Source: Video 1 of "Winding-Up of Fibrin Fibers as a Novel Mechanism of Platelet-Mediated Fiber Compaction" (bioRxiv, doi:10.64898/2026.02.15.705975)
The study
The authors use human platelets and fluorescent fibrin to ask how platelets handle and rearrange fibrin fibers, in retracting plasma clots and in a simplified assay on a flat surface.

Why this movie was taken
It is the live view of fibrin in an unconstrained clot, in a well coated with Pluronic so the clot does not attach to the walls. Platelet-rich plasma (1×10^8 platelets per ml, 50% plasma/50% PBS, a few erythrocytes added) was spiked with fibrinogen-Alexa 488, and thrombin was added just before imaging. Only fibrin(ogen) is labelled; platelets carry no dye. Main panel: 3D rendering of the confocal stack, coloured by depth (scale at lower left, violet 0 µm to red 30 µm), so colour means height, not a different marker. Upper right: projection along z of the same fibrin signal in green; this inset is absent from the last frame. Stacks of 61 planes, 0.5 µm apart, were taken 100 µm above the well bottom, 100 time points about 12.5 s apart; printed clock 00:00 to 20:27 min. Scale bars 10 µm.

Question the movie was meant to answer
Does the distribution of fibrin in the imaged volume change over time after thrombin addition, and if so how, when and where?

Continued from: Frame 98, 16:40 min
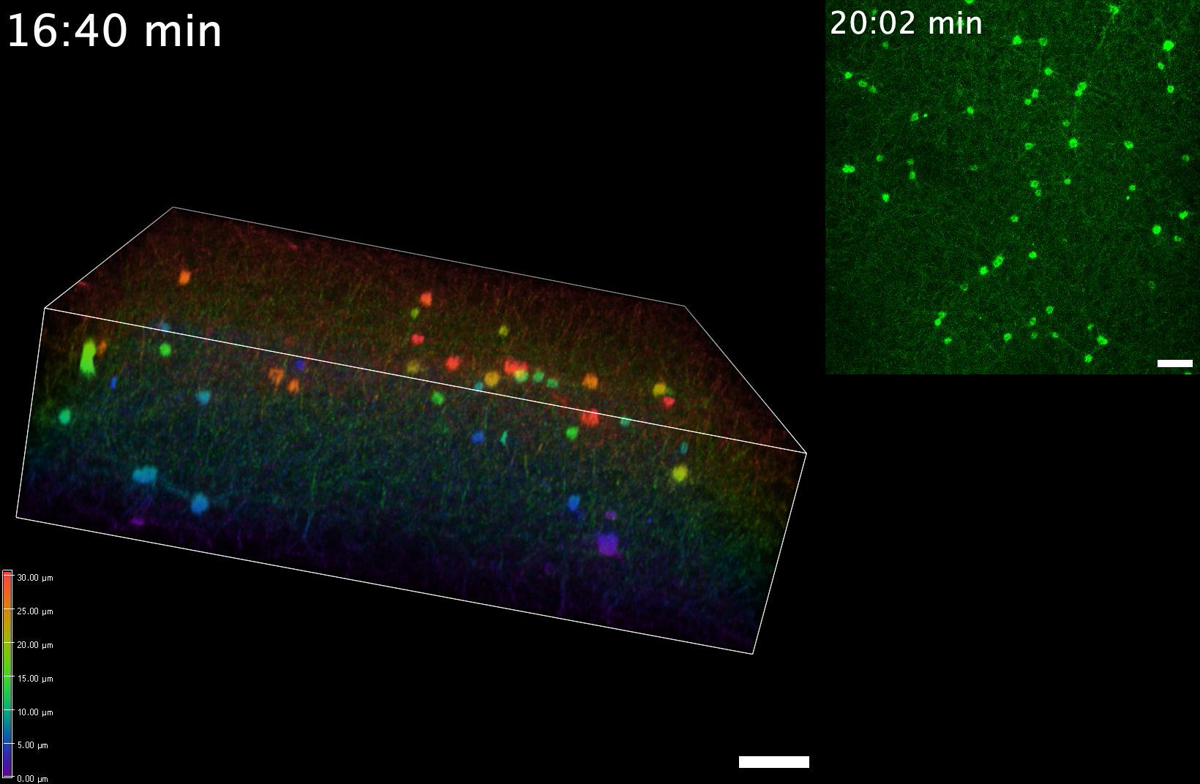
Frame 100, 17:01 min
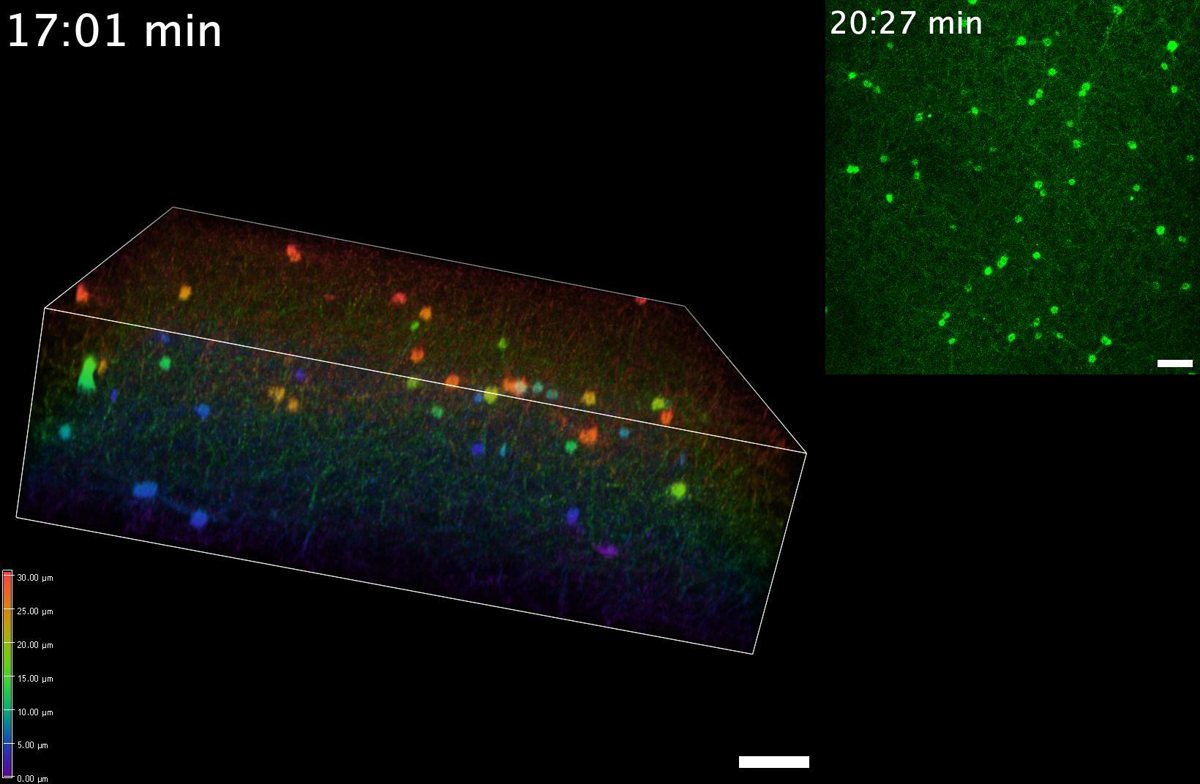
The whole clot keeps sinking as one connected network, carrying its platelet-associated fibrin down about 2–2.5 µm, still near 5.5 µm/min and not visibly faster. The probable cluster and its neighbour stay linked by a faint strand at almost unchanged spacing, so any pull between them is still not shortening it measurably. One large site is cut away as it crosses the volume's floor, while at least four enter from above; one fills out into a lobed body. This is transport, not loss or formation.

The projection, which runs ahead, reaches its last time point with roughly 45–50 separate fibrin-rich sites and several thin strands extending from or between them. About 36 platelets were expected, so the excess fits the vertical compaction of the clot, though the true local platelet density is unknown and single sites may hold more than one platelet or none. The sites and mesh shift together by about 1 µm without converging, and the mesh between sites remains open and continuous.

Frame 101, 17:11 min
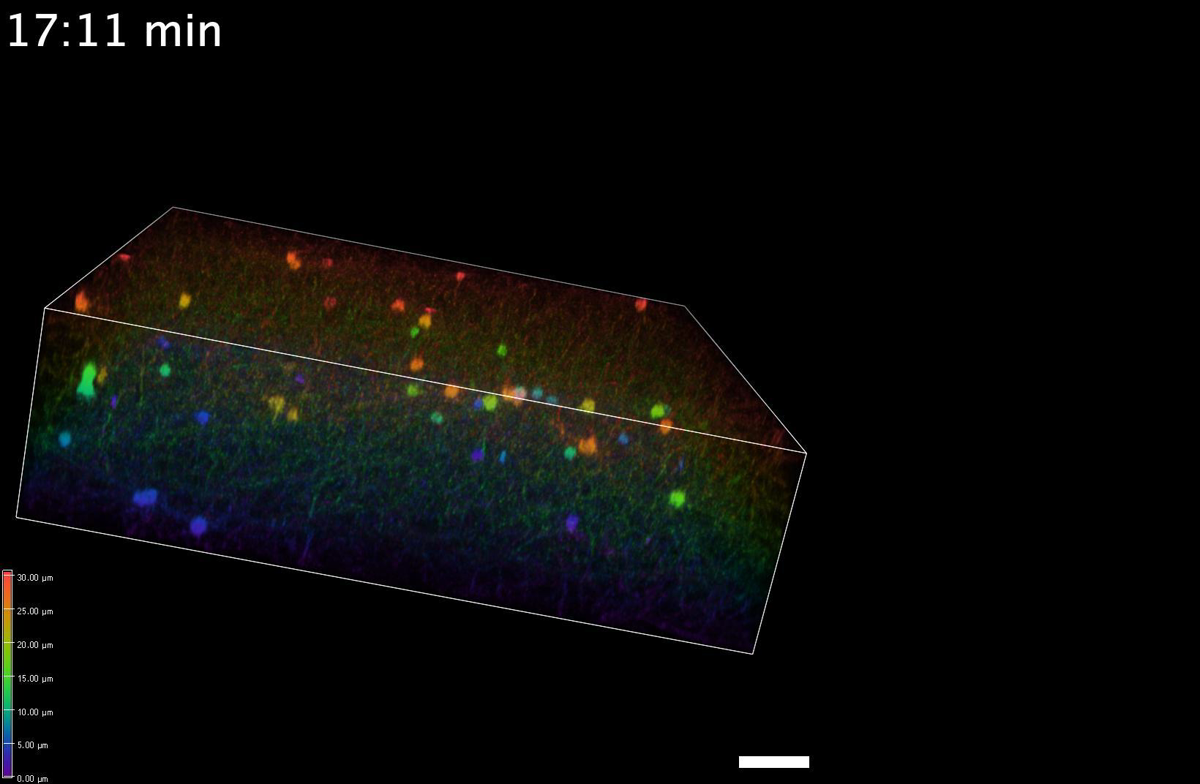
The clot keeps sinking as one connected network, carrying its fibrin-rich, presumed platelet sites a little over 1 µm further down, without visible acceleration (near 5.5–6 µm/min). High and low sites descend almost equally, but one step this short could not reveal the slow compaction. A site at the floor leaves the volume and a few thin new slices appear at the top, again transport rather than loss or formation. The probable cluster and its neighbour keep their spacing; their strand is faint near the dim floor but still discernible, so the link has not broken.

Overall, nearly uniform fibrin became concentrated at platelet-sized sites within minutes, through the whole sampled depth, with strands later linking some neighbouring sites. Platelet capture and pulling through αIIbβ3 and actomyosin is the likely cause, but unlabelled platelets leave it inferred. The mesh between sites persists. Since gaps between heights have been closing, the descent is not focus drift alone, and contraction is the suspected, unproven driver.

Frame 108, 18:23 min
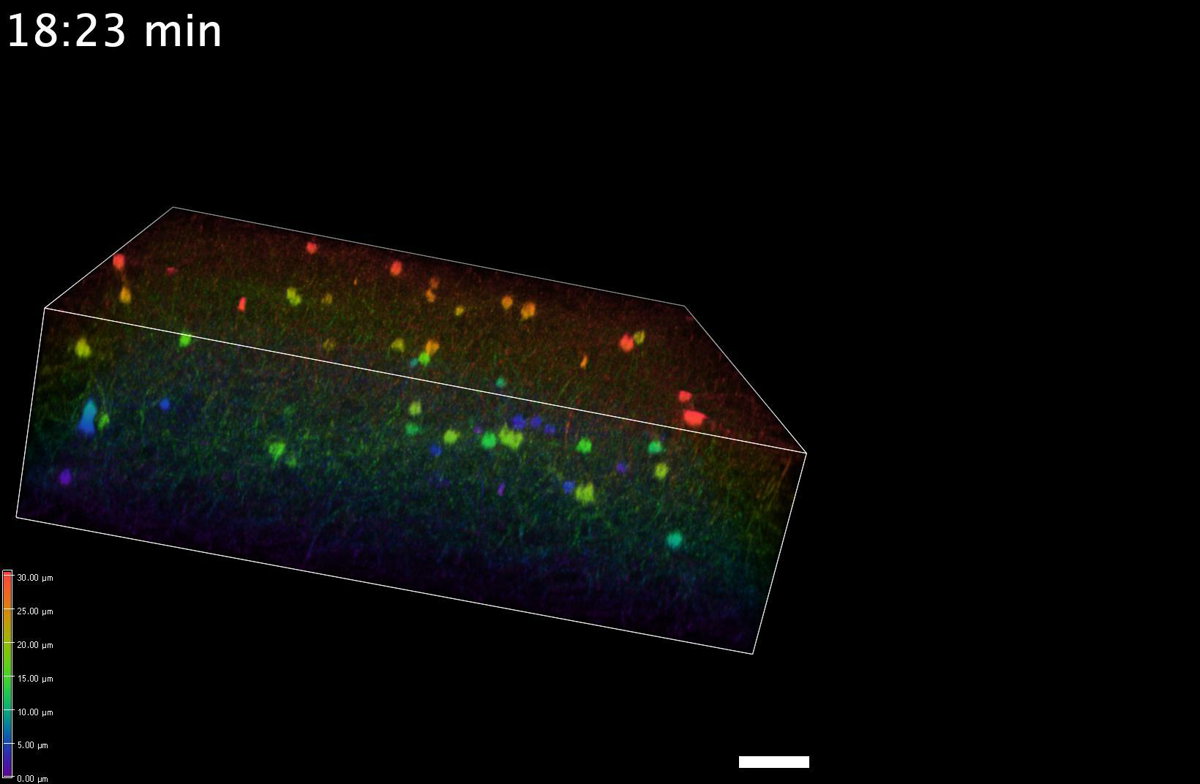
The clot keeps sinking as one connected network, now carrying the probable platelet cluster and its strand-linked neighbour out through the floor. A faint strand still joins them around 17:32 and until they are cut off. Their spacing stays nearly constant throughout, so any pull along the strand never visibly shortened it while in view.

Retained sites descend about 6 µm, close to 6 µm/min, with a sideways shift of about 1 µm. Higher sites again travel farther than lower ones, and gaps between heights keep closing at about 7% per minute: vertical compaction of the clot, as platelet contraction would give. The row of three keeps its spacing, giving no sign of lateral contraction there.

About eight fibrin-rich sites enter from above. One large pair first appears as thin slices and then fills out, which is arrival rather than formation. A faint, upright strand seems to connect one newcomer to the site below it, so platelet traction may be aligning fibrin in this layer too. The surrounding mesh remains continuous, without obvious cleared zones.

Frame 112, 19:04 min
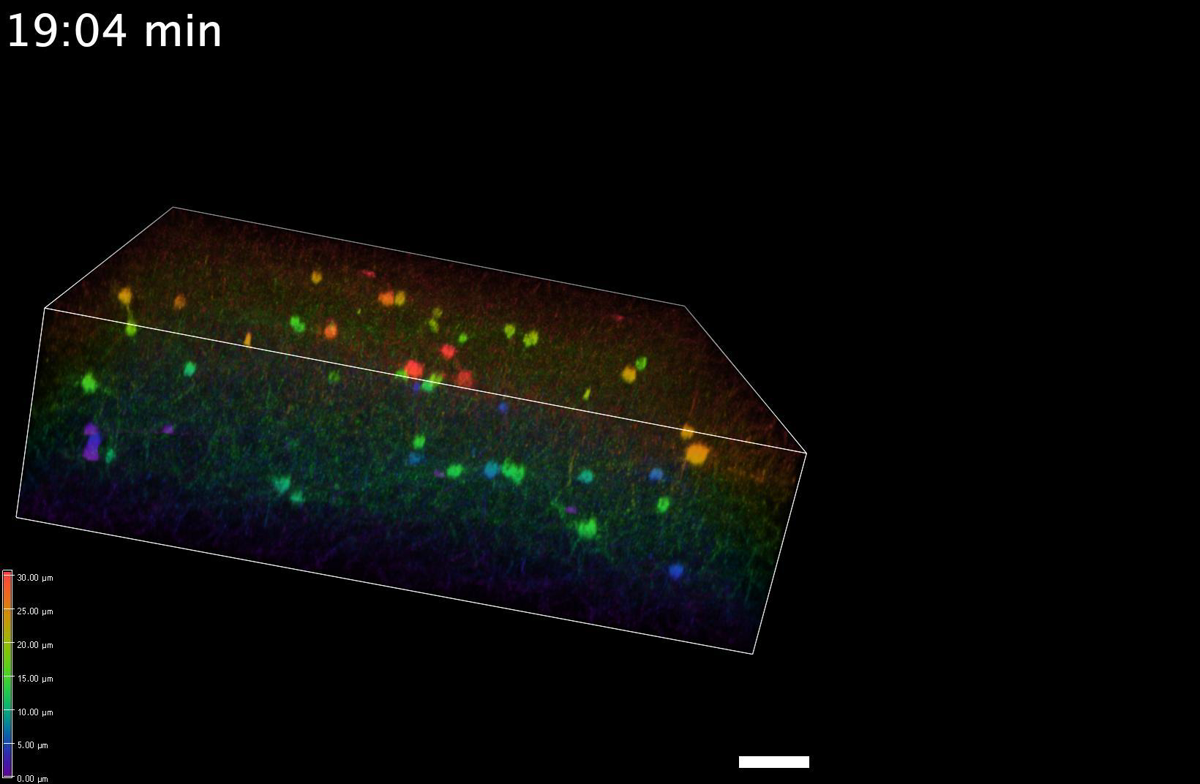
Platelets in this layer may be arranging fibrin around themselves as well as holding compact deposits. Short fibers now seem to radiate from one large lobed site, with one reaching obliquely up and away, and a thin strand rises above the large pair that arrived last time. Such alignment is expected if platelets pull through αIIbβ3 and actomyosin. However, the fibers are faint and the strand enters from above with the clot, so its formation was not seen. The upright strand between the newcomer and the site below is now distinct, at nearly constant spacing.

The network still sinks as one body, by about 5 µm at close to 6 µm/min, no faster than before, but its sideways motion picks up to about 2 µm/min. Sites move sideways together, so the whole clot is being displaced, by uneven contraction elsewhere or by drift. The row of three leaves through the floor with its spacing intact. At least five fibrin-rich sites enter, including three close together that first appear as thin slices and then fill out, so this grouping is arrival, not convergence. The mesh remains continuous, with no clear cleared zones.

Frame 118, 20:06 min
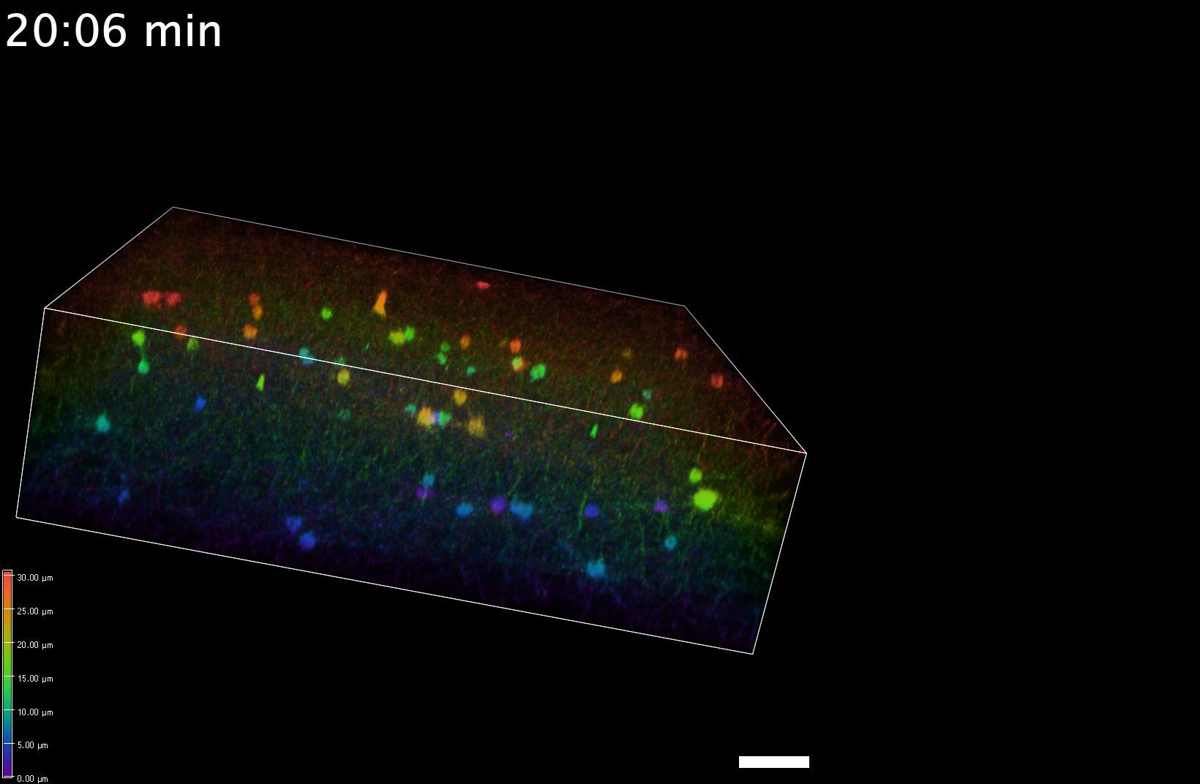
The clot continues to sink and to compact vertically, and it now slides sideways faster as well. Its fibrin-rich, presumed platelet sites drop about 6–7 µm in 62 s, near 6 µm/min and no longer accelerating, while all of them shift sideways together by nearly 3 µm. Higher sites descend nearer 7 µm and lower ones nearer 6 µm, so gaps between heights still close by about 7% per minute. The upright strand between two linked sites shortens by roughly a tenth with this compaction, so its shortening need not mean extra pull. The three grouped sites near the middle keep their spacing, so neighbouring platelets are not visibly drawing together sideways.

Fine fibers near the large lobed site, including the oblique strand above it, persist as they descend, so this alignment is carried with the clot.

About ten fibrin-rich sites enter from above, more than the roughly seven the starting platelet density predicts for such a layer, as compaction would give. One proves to be an upright wedge, perhaps a platelet with fibrin drawn out along its pulling axis, but it arrived already shaped and axial blur may exaggerate its length.

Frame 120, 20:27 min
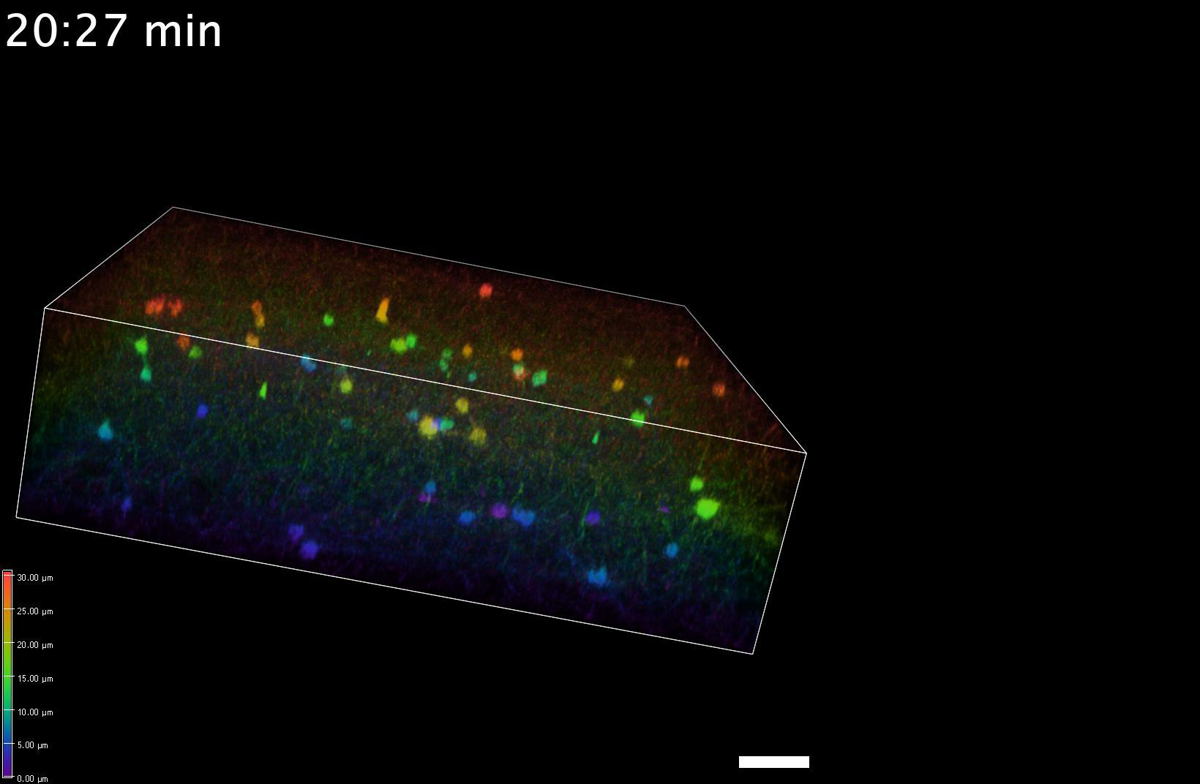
The fibrin network makes one last small step downward as a connected body, carrying its fibrin-rich, presumed platelet sites about 1.2 µm. All of this movement falls within a single 12.5 s stack interval, so the descent continues near 6 µm/min without visible acceleration. One site fills out at the top while another is nearly cut away at the floor: transport, not formation or loss. The three grouped sites and the large lobed site with its neighbour keep their spacing, and fine fibers nearby persist, fainter.

Over 20 minutes, initially near-uniform fibrin became concentrated at platelet-sized sites throughout the sampled depth, beginning within the first minute, with strands between some neighbouring sites from about 6 min. Platelet capture and pulling through αIIbβ3 and actomyosin probably explain this, but the platelets are unlabelled. A continuous mesh remains between the sites. From about 10 min the clot also compacted vertically, so its descent is not focus drift alone; contraction is the plausible driver, with settling or collapse under its own weight not excluded.

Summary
Thrombin converts fibrinogen to fibrin and activates platelets, which, from other work, bind fibrin through αIIbβ3 and pull with actomyosin. At 00:00 a fine, nearly uniform mesh already filled the volume. Within the first minute, labelled fibrin(ogen) began gathering at sites about 2 µm across, probably platelets. By 02:34 about 14 were visible at different depths, and most persistent ones then became brighter. From about 6 min thin strands linked some neighbouring sites; one between sites 12 µm apart strengthened steadily until about 10.5 min, and another later joined a probable platelet cluster to its neighbour, both at nearly constant spacing. By 19:04 short fibers appeared to radiate from one lobed site. A continuous mesh persisted between sites.

Meanwhile the network sank as a connected body, from about 2 µm/min at 2.5–5 min to about 6 µm/min, steady from about 17 min. The total, roughly 75 µm, exceeds twice the imaged depth, so late frames show different clot from early ones. From about 10 min the clot also compacted vertically, by 5–7% per minute, with hardly any lateral shortening in the field. This excludes focus drift as the whole story; contraction is the plausible driver, and settling or collapse under gravity remains possible.

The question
Yes: fibrin changes from near-uniform to focally enriched. The movie answers this clearly for the change itself and partly for its timing and cause. Compare 00:00, one large bright body in an even mesh, with 02:34, when new sites had brightened in place throughout the depth. Later frames (10:18, 15:59, 18:23, 20:27) show more and larger sites, and the last projection (20:27 on its own clock) shows nearly 50 of them widely scattered. However, many late sites entered from above already bright, and compaction packs sites closer, so the rising count does not measure continued accumulation in one region. Unlabelled platelets, and no control without platelets or with blocked contraction, leave platelet handling inferred. In other work on plasma clots, blocking αIIbβ3 prevented fibrin compaction at platelets and inhibiting myosin II reduced it (PMC5668372), which fits that reading.

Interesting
1. Some sites are ring-like in projection (02:34 onward). Fibrin(ogen) may surround an unlabelled platelet body or part of it. Moderately sure of the rings, less of the meaning; in the study's labelled, fixed platelets (video 2), compact fibrin can also form a ring at the platelet's centre. Test: label platelet membranes live, image at higher resolution, and use αIIbβ3 or myosin II inhibitors to separate capture from pulling.

2. Sinking speeds up about threefold, upper sites descend faster than lower ones, and late in the movie the clot also slides sideways, from about 1 to 3 µm/min. Sure of the motion and of the vertical compaction, unsure of their cause. Test: fixed reference beads on the well bottom, tracer beads in the clot, with and without blebbistatin.

3. Strands join presumed platelets about 8–12 µm apart while spacing along most of them stays nearly constant; one late upright strand shortens only about as the surrounding clot compacts. They may be fiber bundles under balanced tension. Sure of the strands and of the gradual strengthening of one; tension is a guess. Test: cut one with a laser and measure recoil.

